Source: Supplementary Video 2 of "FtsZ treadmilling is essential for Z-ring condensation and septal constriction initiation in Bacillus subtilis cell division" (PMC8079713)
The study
The authors use live-cell microscopy, nanofabricated cell traps and microfluidics to ask what the dynamics of FtsZ filaments do at each stage of division in this rod-shaped bacterium. FtsZ is a cytoskeletal tubulin homologue that assembles at mid-cell as the Z-ring.

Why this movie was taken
It demonstrates the imaging method, VerCINI. Rods are held upright in a regular array of agarose microholes (about 5 µm spacing in the mould), so the division site lies in the imaging plane and is viewed end-on. Strain SH130 expresses FtsZ-GFP (grey) from the native locus and lacks flagellar motility (Δhag); no drug is described. Ring-HiLO illumination, 1 s exposure, stated interval 2 s. A first section shows the whole recorded field; a second shows nine Z-rings from the same measurement at higher magnification. A clock in seconds is printed; whether it restarts for the second section is not stated. Scale bars 3 µm.

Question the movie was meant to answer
What can be seen of FtsZ-GFP distribution in each end-on cell, how does it differ between cells, and does it change over time?

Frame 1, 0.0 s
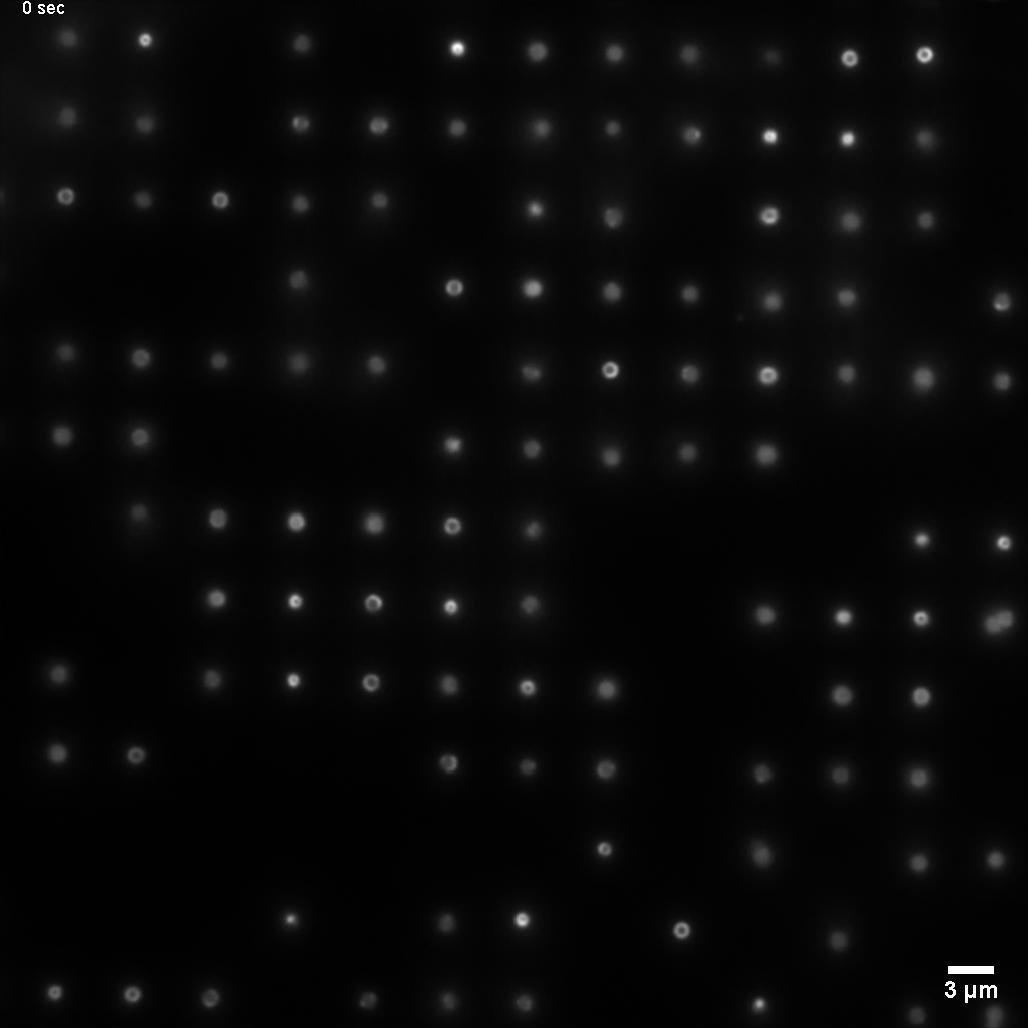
Each spot is one *Bacillus subtilis* rod standing upright in its microhole, so we look down the cell's long axis, and a division site that lies in focus appears as a cross-section. FtsZ-GFP reports where this tubulin homologue sits. FtsZ exchanges between a cytoplasmic pool and GTP-dependent filaments, which are tethered to the membrane by adaptors such as FtsA. From other work, these filaments treadmill around the circumference, condense into a Z-ring at mid-cell and help guide the wall synthesis that builds the septum. The movie asks how FtsZ is distributed around each cell and whether that changes over seconds.

The population is unsynchronised, and this frame catches cells in several states. Some carry a bright annulus with a dark centre, about the width of a cell, so FtsZ is concentrated at the envelope. Several of these annuli are uneven around their circumference, suggesting patchy filament coverage. Other cells have small, very bright rings or spots, probably constricting septa in which FtsZ is packed into a shorter perimeter. Many show only a dim, filled disc, consistent with cytoplasmic FtsZ, though a Z-ring above or below the focal plane would look similar. A few discs have off-centre patches, possibly sparse early filaments. One frame cannot show movement.

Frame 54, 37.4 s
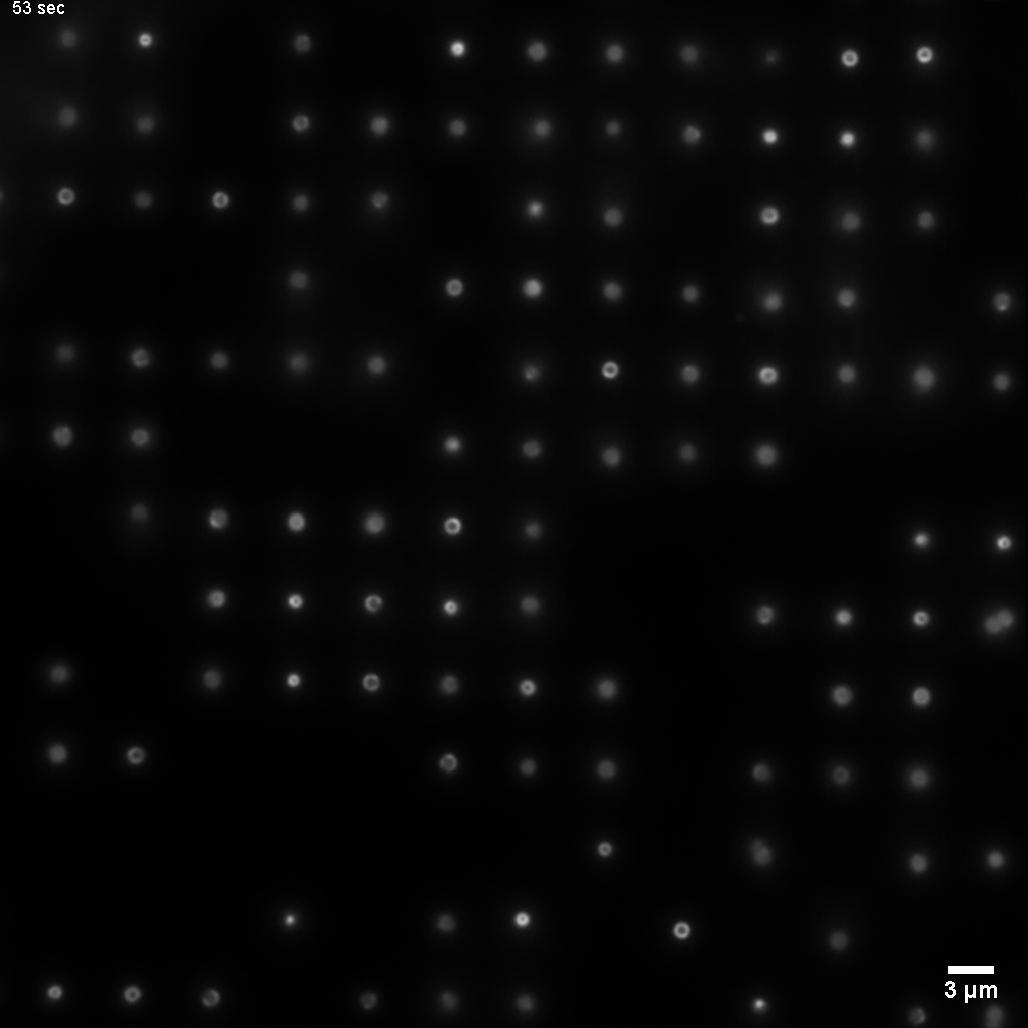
Over these 53 s by the printed clock, the cells keep their division state while FtsZ is rearranged within some of them. Condensed rings and small bright septal rings persist in the same cells with no clear change in diameter, as expected if constriction takes many minutes.

The sparser cells change most. One dim cell loses its edge patch and becomes a nearly even disc, another goes from two blurred side patches to a single small focus, and a lopsided annulus evens out around its circumference. A few dim discs gain a clearer rim, and one Z-ring brightens. Most neighbours hold steady, which argues against field-wide focus drift, though tilt of single cells could contribute.

The likely cause is filament treadmilling plus exchange with the cytoplasmic pool. In one full-width ring the heaviest arc slides clockwise from one flank to the opposite upper shoulder between about 7 and 20 s, roughly 40 to 60 nm per exposure. That is 20 to 30 nm/s if exposures are 2 s apart as stated, near the roughly 30 nm/s reported elsewhere, and about twice that if the clock, which adds one per frame, is literal. A travelling group of filaments is therefore plausible in this ring; in most other cells no patch can be followed.

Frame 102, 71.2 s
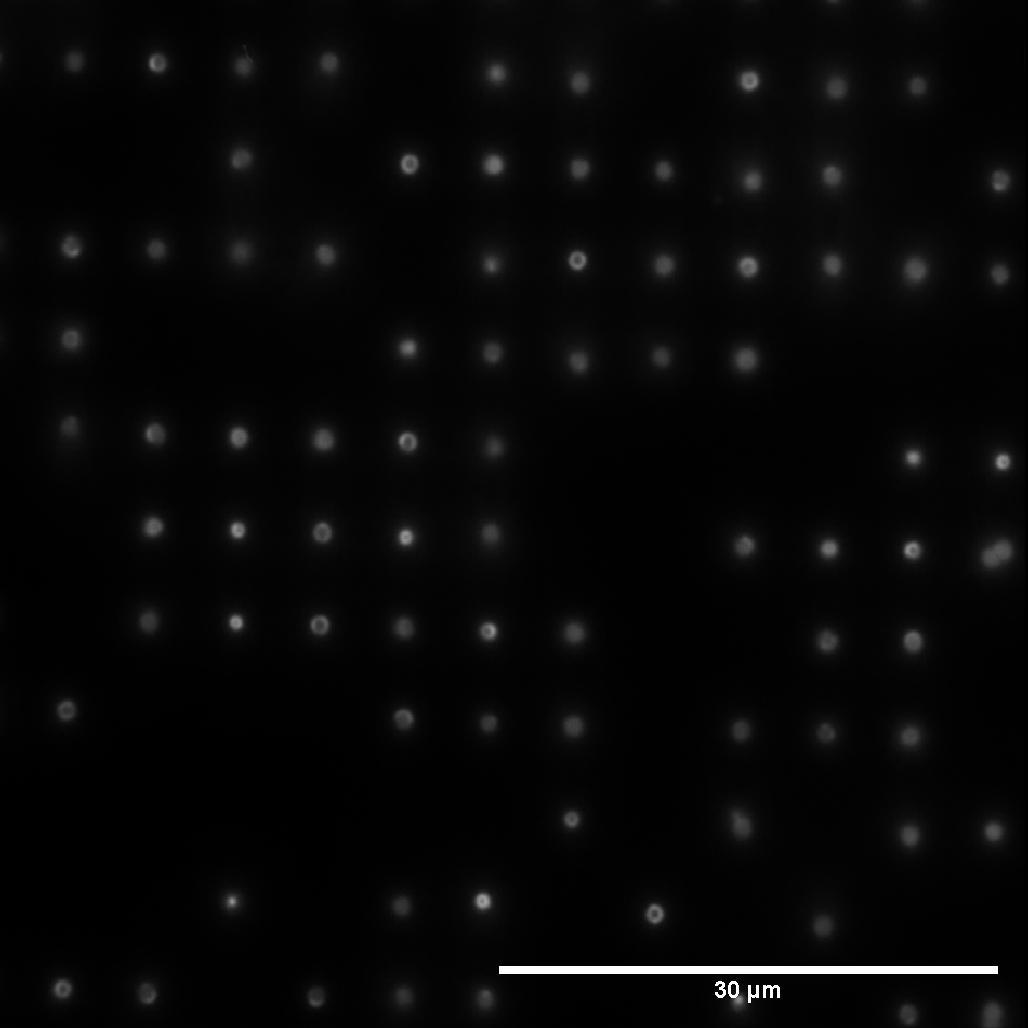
The FtsZ pattern that defines each cell's division stage holds for roughly another 50 s (the clock reached 99 s before disappearing as the view began to enlarge). Condensed rings, small bright septal rings and diffuse discs all remain in the same cells. Allowing for the enlargement, the clear rings keep their diameter, so constriction is still too slow to register here.

Within this stable framework, FtsZ density shifts locally. One annulus that was heavier on one side becomes more even, while another cell loses its compact focus gradually and ends as a nearly plain disc. Loss of filaments to the cytoplasmic pool, or their movement out of focus, could explain that fading. A small focus near the edge of another cell persists throughout, so not all sparse assemblies are short-lived. Stable rings with changing coverage fit continuous subunit turnover, but treadmilling is hard to follow at this magnification. The dimming, about 12% in the median cell since the start, is probably GFP bleaching rather than ring disassembly.

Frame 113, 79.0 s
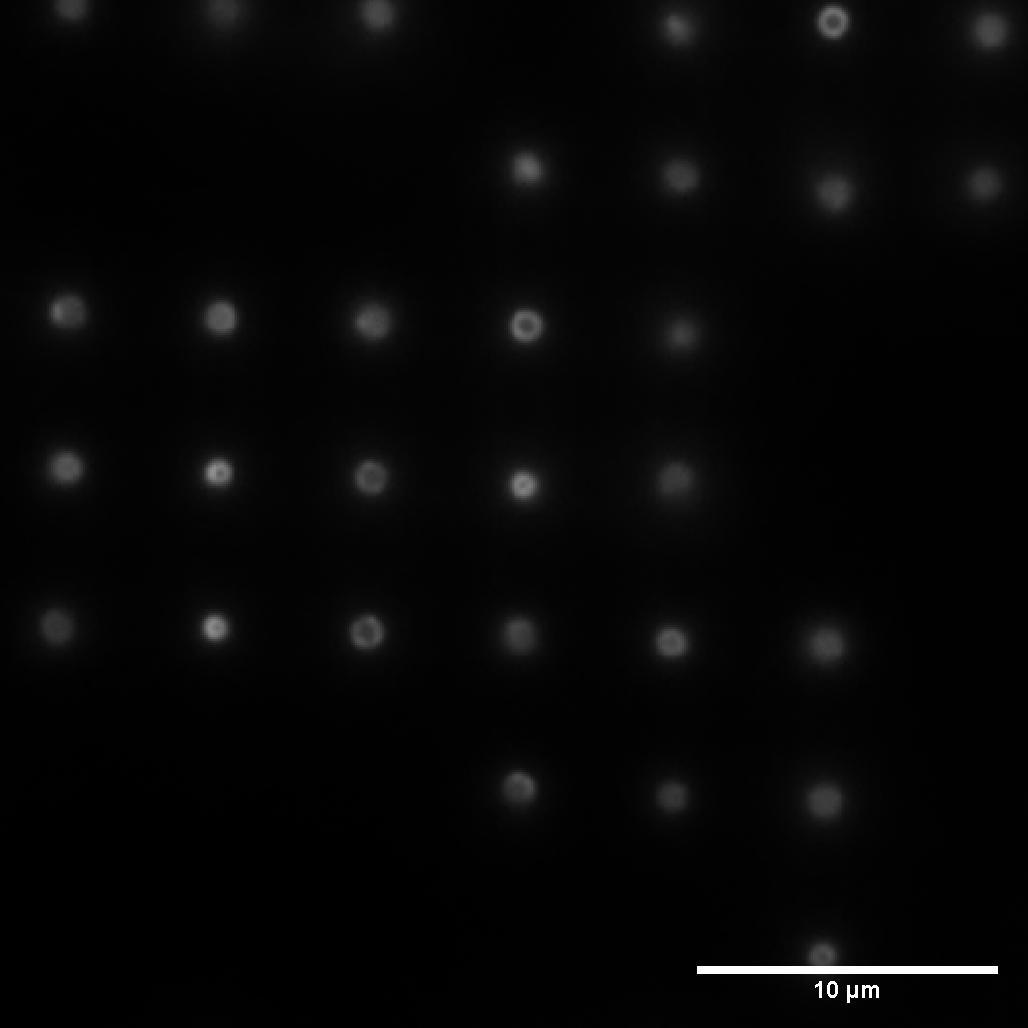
No cell visibly changes its division state over about 44 exposures (44 s at the clock's pace, since the enlarging view now advances about four exposures per frame), but the closer view strengthens the reading of the smallest bright signals as constricting septa. Several former spots now show a faint dark centre, so FtsZ still lines a narrow opening, probably at the leading edge of the ingrowing septum. Neighbouring cells carry wider rings close to full cell width. Allowing for magnification, neither class narrows measurably.

FtsZ coverage is more changeable than ring size. One wide, clear ring becomes more even around its circumference, while another keeps a brighter arc along one side. A diffuse cell shows an edge focus that stays near one site through several successive views before weakening, so it is probably a real filament cluster near the membrane rather than noise. Subunit exchange and treadmilling could both produce such shifts at this pace, but the skipped exposures prevent a patch from being followed.

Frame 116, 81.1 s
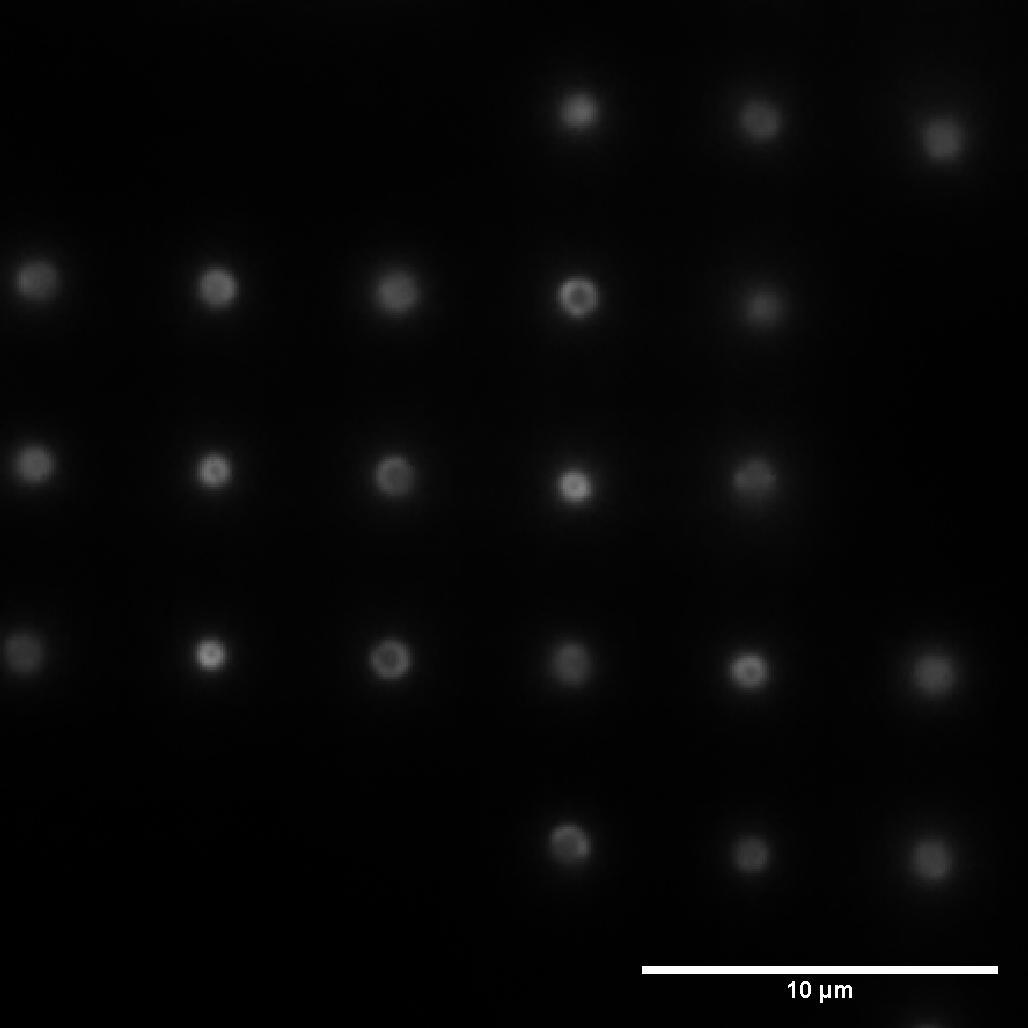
FtsZ is most clearly patchy in one cell with a thin, incomplete ring. Its brightest arc starts along one quarter of the envelope and then seems to extend to the neighbouring side, where a denser patch stands out, leaving the far side sparse. This probably reflects filament clusters gaining and losing subunits around a Z-ring that is still assembling. Treadmilling could account for the shift: about 12 exposures pass here, so at 30 nm/s a filament would move roughly 0.36 µm by the clock's pace, or 0.7 µm if exposures are 2 s apart as stated. With only every fourth exposure shown, one travelling cluster cannot be told from separate patches that brighten in turn.

Another sparse cell carries a focus at its edge that fades by the end, which is too brief to call disassembly. The complete rings and the narrow constricting septa keep their FtsZ and, allowing for enlargement, their diameter, so dense rings look steadier than sparse ones.

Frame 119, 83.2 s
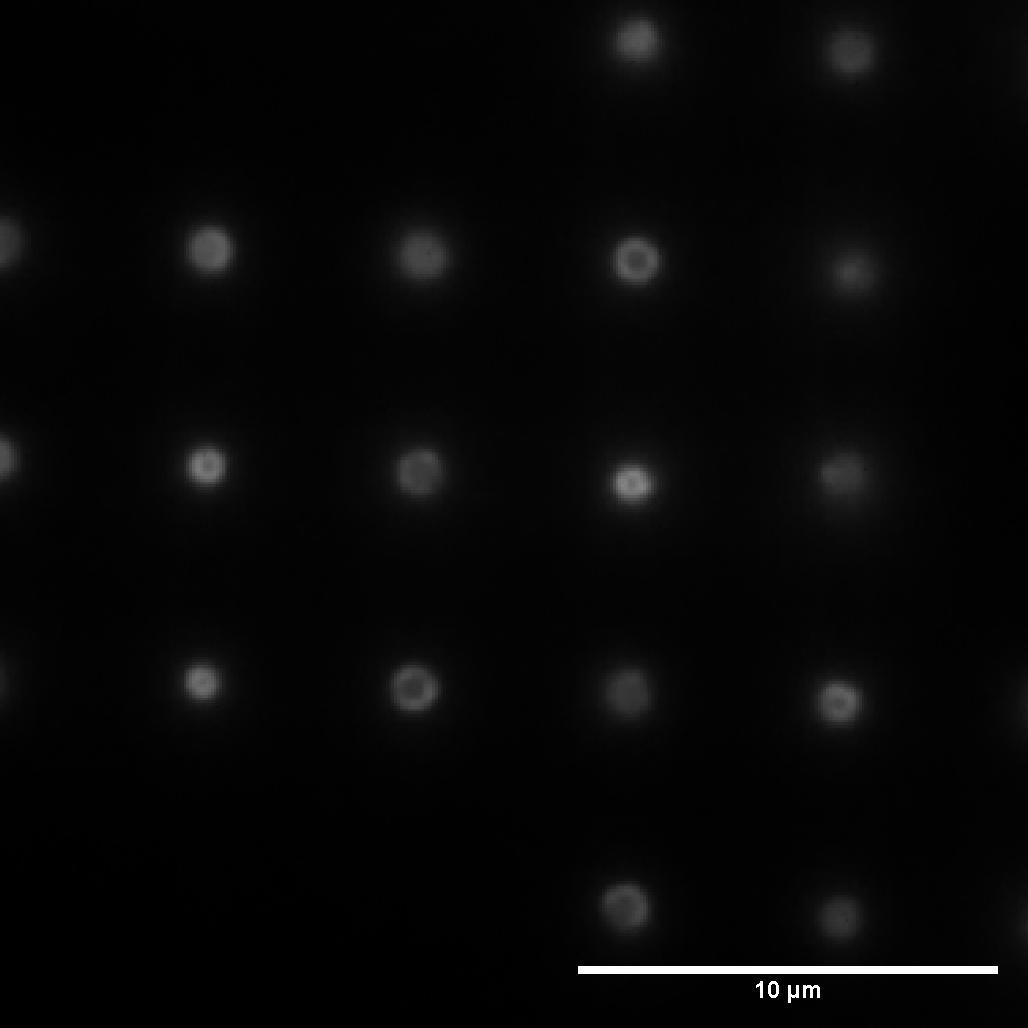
The incomplete Z-ring keeps redistributing its FtsZ. The dense patch on one side loses its prominence, the arc across the opposite shoulder briefly becomes strongest, and the annulus ends thinner in contrast and more even. The signal does not pass from one patch to the next in a steady direction, which weakens the case for a single travelling filament. Several clusters, each gaining and losing subunits or treadmilling over the roughly 12 exposures that pass here, fit better, although the skipped exposures could hide a continuous path. A nearby sparse cell likewise shows a focus at its edge that weakens within a frame or two.

The complete rings stay about 1.1 µm wide once the enlargement is allowed for, and the constricting septa also stay the same size. Constriction should be undetectable over so short a span. The diffuse cells remain without a defined ring, so no new Z-ring assembles in focus here.

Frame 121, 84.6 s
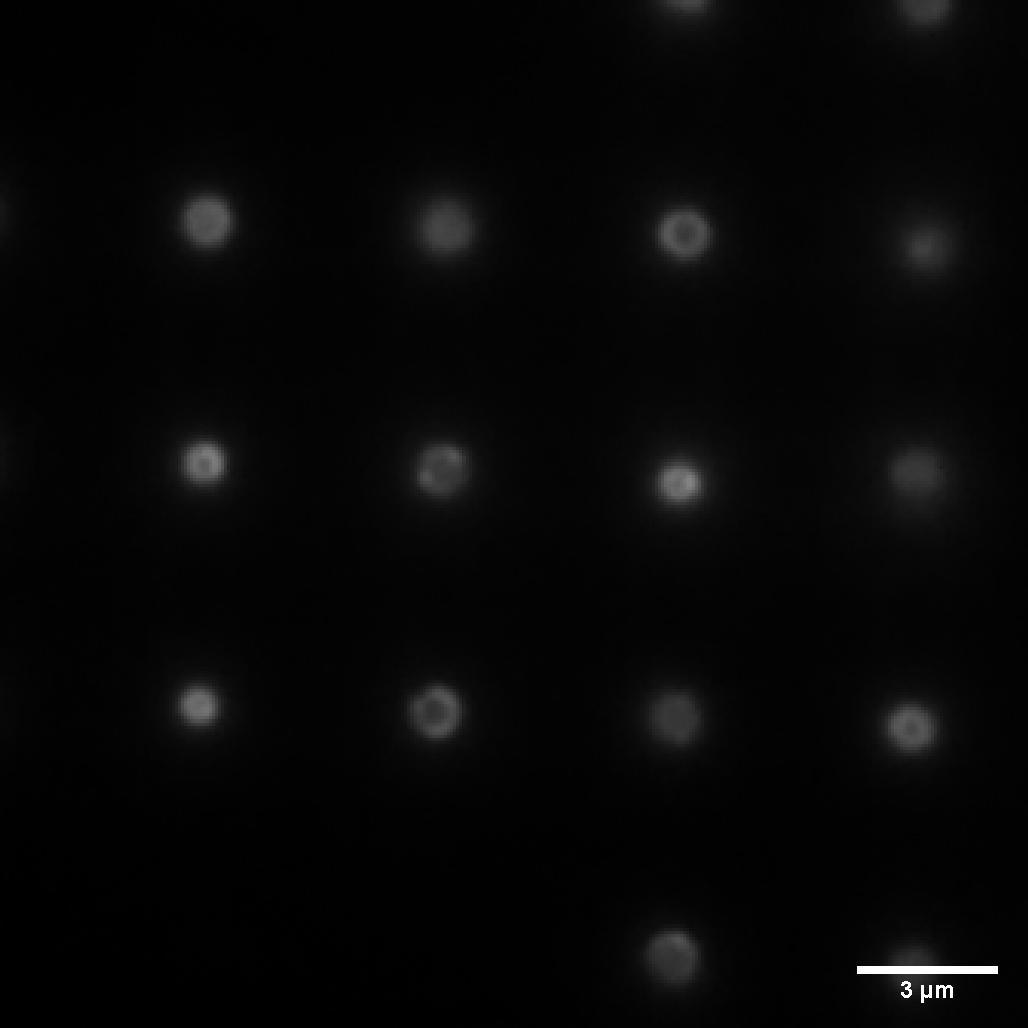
FtsZ coverage becomes uneven again in the sparse Z-ring lying between two constricting septa. Its fairly even annulus gives way to two denser stretches, one on the upper shoulder and one on the roughly opposite flank, with thinner coverage between. Two separated patches fit several filament clusters around one envelope better than one moving filament. About 8 exposures pass, enough at the rate reported elsewhere for 0.24 µm of treadmilling by the clock's pace, or about 0.5 µm at the stated 2 s interval. Yet both stretches strengthen almost where they first appear, so local gain of subunits is likelier than transport.

Another sparse ring keeps its heavier arc along the same shoulder, so some uneven coverage outlasts the flicker. A diffuse neighbour's edge patch weakens, as such foci have done before.

The dense wide ring stays about 1.1 µm across after allowing for magnification. The narrow septa keep their size too, and the fading of one's dark centre is too slight to call closure.

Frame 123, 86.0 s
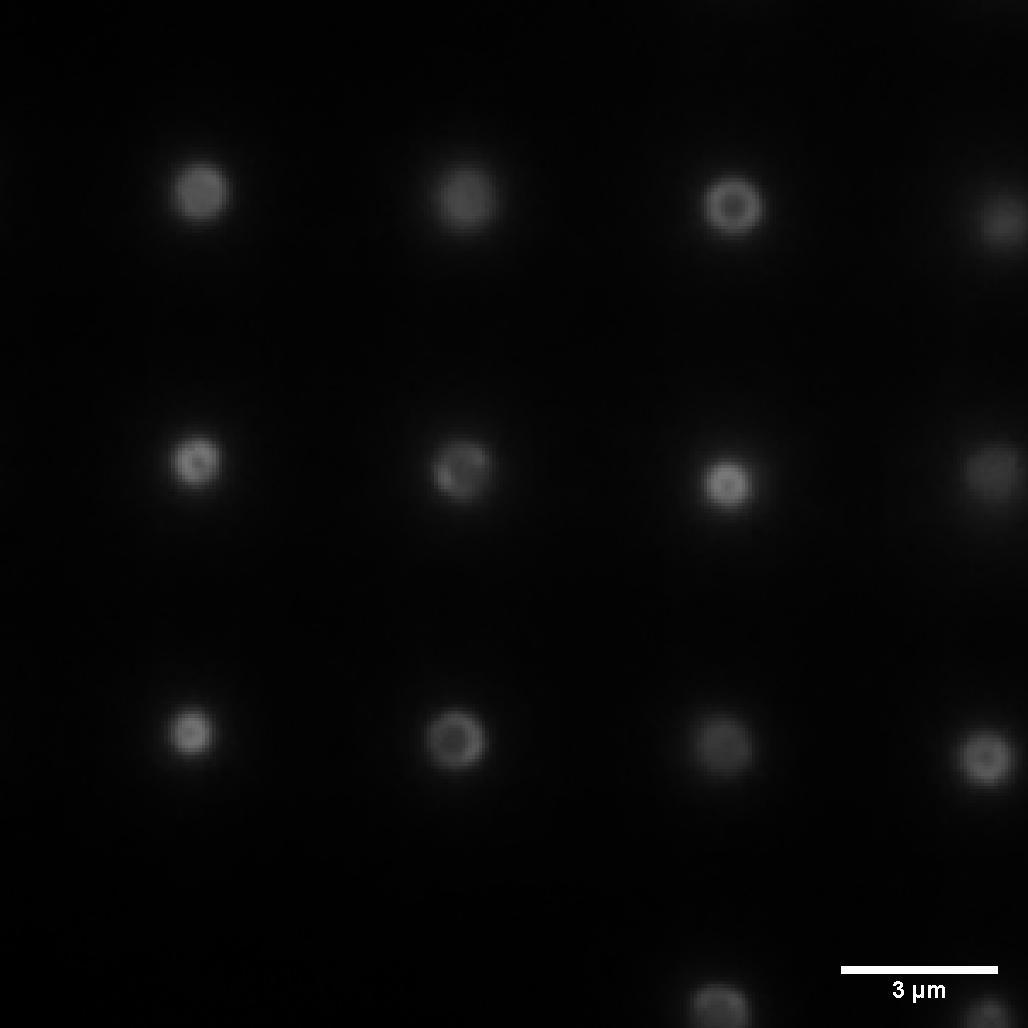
The sparse Z-ring between two constricting septa keeps its FtsZ in two separate stretches. Its contrast softens briefly, then the upper shoulder and the roughly opposite flank stand out again, with thin coverage between. It fits two filament clusters held at the membrane while their density fluctuates. About 8 exposures pass, in which filaments moving at about 30 nm/s would shift 0.24 µm by the clock's pace, or twice that at the stated 2 s interval. The flank cluster hardly moves and the shoulder cluster drifts by less than 0.1 µm, so both look nearly static. In other work, filaments in nascent B. subtilis rings are slower on average than in mature ones (PMC11473364), and this sparse ring may be one.

The narrow septa still surround a faint dark centre, including the one whose centre had seemed to fade, so that fading was not closure. Allowing for magnification, neither they nor the full-width rings narrow. The diffuse cells gain no lasting rim or focus, so no new ring assembles in focus.

